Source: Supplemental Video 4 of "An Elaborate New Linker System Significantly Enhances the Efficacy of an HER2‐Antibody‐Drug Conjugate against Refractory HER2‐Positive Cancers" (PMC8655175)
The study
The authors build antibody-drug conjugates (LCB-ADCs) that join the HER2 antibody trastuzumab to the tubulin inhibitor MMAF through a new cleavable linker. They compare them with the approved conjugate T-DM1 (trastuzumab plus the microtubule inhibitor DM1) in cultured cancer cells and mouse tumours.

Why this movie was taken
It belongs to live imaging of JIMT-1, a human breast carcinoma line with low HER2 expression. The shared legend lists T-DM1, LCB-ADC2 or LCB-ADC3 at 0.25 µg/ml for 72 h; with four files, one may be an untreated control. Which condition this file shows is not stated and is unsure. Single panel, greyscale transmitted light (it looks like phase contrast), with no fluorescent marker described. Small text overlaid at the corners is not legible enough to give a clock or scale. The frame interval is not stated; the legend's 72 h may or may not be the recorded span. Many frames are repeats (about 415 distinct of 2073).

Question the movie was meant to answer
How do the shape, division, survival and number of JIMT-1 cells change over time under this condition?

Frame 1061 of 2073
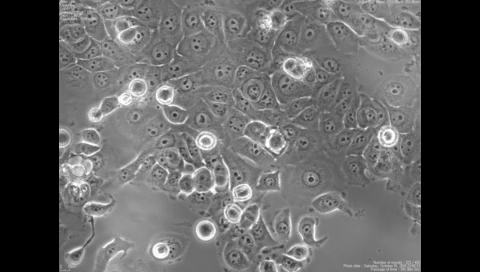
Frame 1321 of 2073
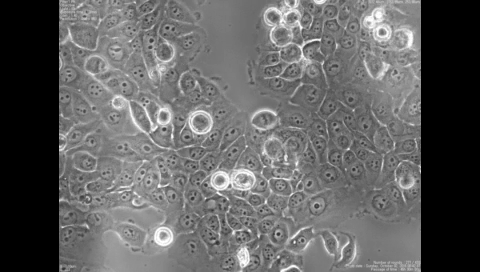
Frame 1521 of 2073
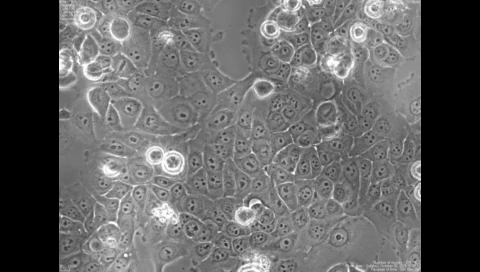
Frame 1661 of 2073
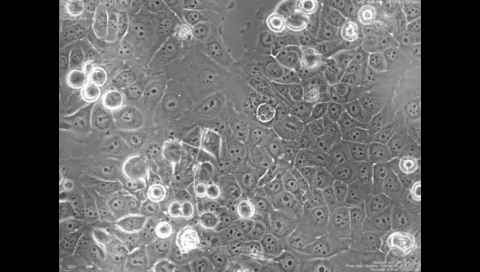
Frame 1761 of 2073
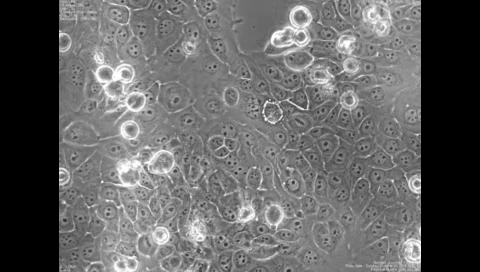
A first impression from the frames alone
An apparently enclosed cell completes mitosis inside a living host, and its rim alternates between clear and faint. Seen: a round nucleated cell lies inside a flat host (1361). By 1420 there are two touching, bright-rimmed daughters in the same outline. Their rims then nearly vanish and both show nuclei (1479-1538), and by 1597 both have bright beaded rims again. Known: entotic inner cells can divide inside their host. Inference: the bright rim may mark a fluid gap or contractile blebbing, so the faint phase would be inner cells re-spreading against the vacuole wall after mitosis and the bright phase renewed contraction or vacuole swelling. This cycling of rim state with the inner cell's division is not explained by the background.

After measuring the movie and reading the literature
Swallowed cell divides; its outline fades and returns
In one case, a living cancer cell apparently enclosed in a neighbour rounds up and divides there; the bright outline of both daughters fades, stays faint for about two hours, then returns with no second division, after which one daughter loses its outline and may leave.

Limits first: this is one structure in one movie, without membrane label or depth. Enclosure, a gap around the inner cell, and contraction could not be tested; the area test was inconclusive, and a late check of the host came out partly against the simplest reading.

What is seen is clear. A JIMT-1 cell lying within a larger neighbour gains a thin bright rim as it rounds (round 285-286, about 10 min each), forms a metaphase plate (about 288-291), enters anaphase (292) and becomes two touching daughters (294) beside the host's displaced, many-nucleolus nucleus. Rim contrast is 80 grey levels in mitosis, declines slowly after cytokinesis, steps down at rounds 308-310 to about 15, and climbs to about 70 by 326-330, in 2 of 2 daughters. Random monolayer spots have a 95th percentile of 25-29. The daughters' frame-to-frame changes correlate at 0.51 (0 of 49 shifted controls as high), falling to 0.36 without the two transitions. Surrounding sharpness and borders stay level.

The first reader's cycle tied to division does not hold. Brightening precedes division, and the second bright phase involves none; daughter A stays bright for the remaining 18 h. At round 345 B alone loses its rim within one frame and perhaps joins the monolayer.

The likeliest account is mechanical: a cell pressed to the vacuole wall shows little edge, while a rounded or detached one shows a bright edge. The first brightening fits mitotic rounding well. The return is less certain: the host nucleus also gained contrast, from about 25 to 42, beginning slightly before most of the rim rise, so host thickening or a vacuole change may drive or share in it. A cell wedged under or over the host also remains possible.

The nearest paper I opened, Garanina 2017, describes close apposition (stage I) and shrinkage with protrusions (stage II) in MCF7 and A431 monolayers, with 4 of 13 inner cells exiting. A review reports division inside the host (9% in MCF7) and release (12-18%). Only the order remains: gap at mitosis, closure, reopening without mitosis, different fates.

The source paper uses the videos for mitotic arrest and death; its text search, supplement and Figures 3, 4 and 5 show nothing of this. Three other movies gave 0 clear repeats in a weak search. A drug role cannot be judged in this unlabelled file. Verdict: a real, well-resolved single case of a known behaviour with one unreported, untested detail.

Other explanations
(1) Inner cell wedged under or over the host, not enclosed, about 20%: it would round, divide and re-spread in the same way, and B's departure fits it. Against: closed thin rim in the host's focal plane, host nucleus displaced, pair carried along for hours. Not excluded.
(2) Host-level or shared-vacuole change (host thickens or contracts; vacuole opens or swells) as the main cause of the fade and return, about 17%. For: both daughters step together; the host nucleus gains contrast at the second brightening. Against: B changes alone at r345; the first brightening goes with the inner cell's own rounding.
(3) Focus, drift or repeated frames, about 3%: surroundings level; a small local focus change at the host is not fully excluded.
Separate questions: decline of A as the reason its second bright phase persists, possible (inclusion, beading), but A does not collapse in 18 h. Drug effect: cannot tell; the file is unlabelled, and confluence with normal divisions makes untreated or T-DM1 likelier than an LCB-ADC.

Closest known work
PMC5624876 (Garanina 2017; opened): nearest. MCF7/A431 monolayers, phase contrast and time-lapse; stage I close apposition, stage II shrinkage with protrusions; 4 of 13 inner cells exited. Same: adherent carcinoma, both states, exit. Differs: stages given as a one-way sequence; the passages read do not describe division of the inner cell or return from gapped to apposed.
PMC9102690 (review; opened): cites Overholtzer 2007, 9% (MCF7) and 0.8% (MCF10A) of inner cells divide inside the host, 12-18% released. Division and release are therefore known. The original was not read.
PMC5505699 (Durgan 2017; opened): mitosis drives entry into neighbours; here mitosis happens in a cell already inside.
PMC7822940 (opened in passages): some inner cells stay alive; repeated LC3 recruitment in rare cases; rim state not addressed there.
PMC4696517 (abstract in search only): mitotic cells round against pillar confinement and daughters return; a mechanical parallel.
Left as new: only the order gap, closure, reopening without mitosis, in one structure.

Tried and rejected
Field-wide focus or drift as cause: rejected. Rim cycle locked to division: rejected for the second bright phase. Area test of contraction versus swelling: inconclusive. Local host control: partly against the inner-cell-only reading. Ring search for further cases: not selective. Tracing the inner cell before r276: continuity hidden by a host rounding and apparent mitosis about r256-275 with bright debris on top; failed host cytokinesis is possible, not shown. B's exit: its nucleus seems to join the monolayer from about r354, but its border is not followed without doubt.

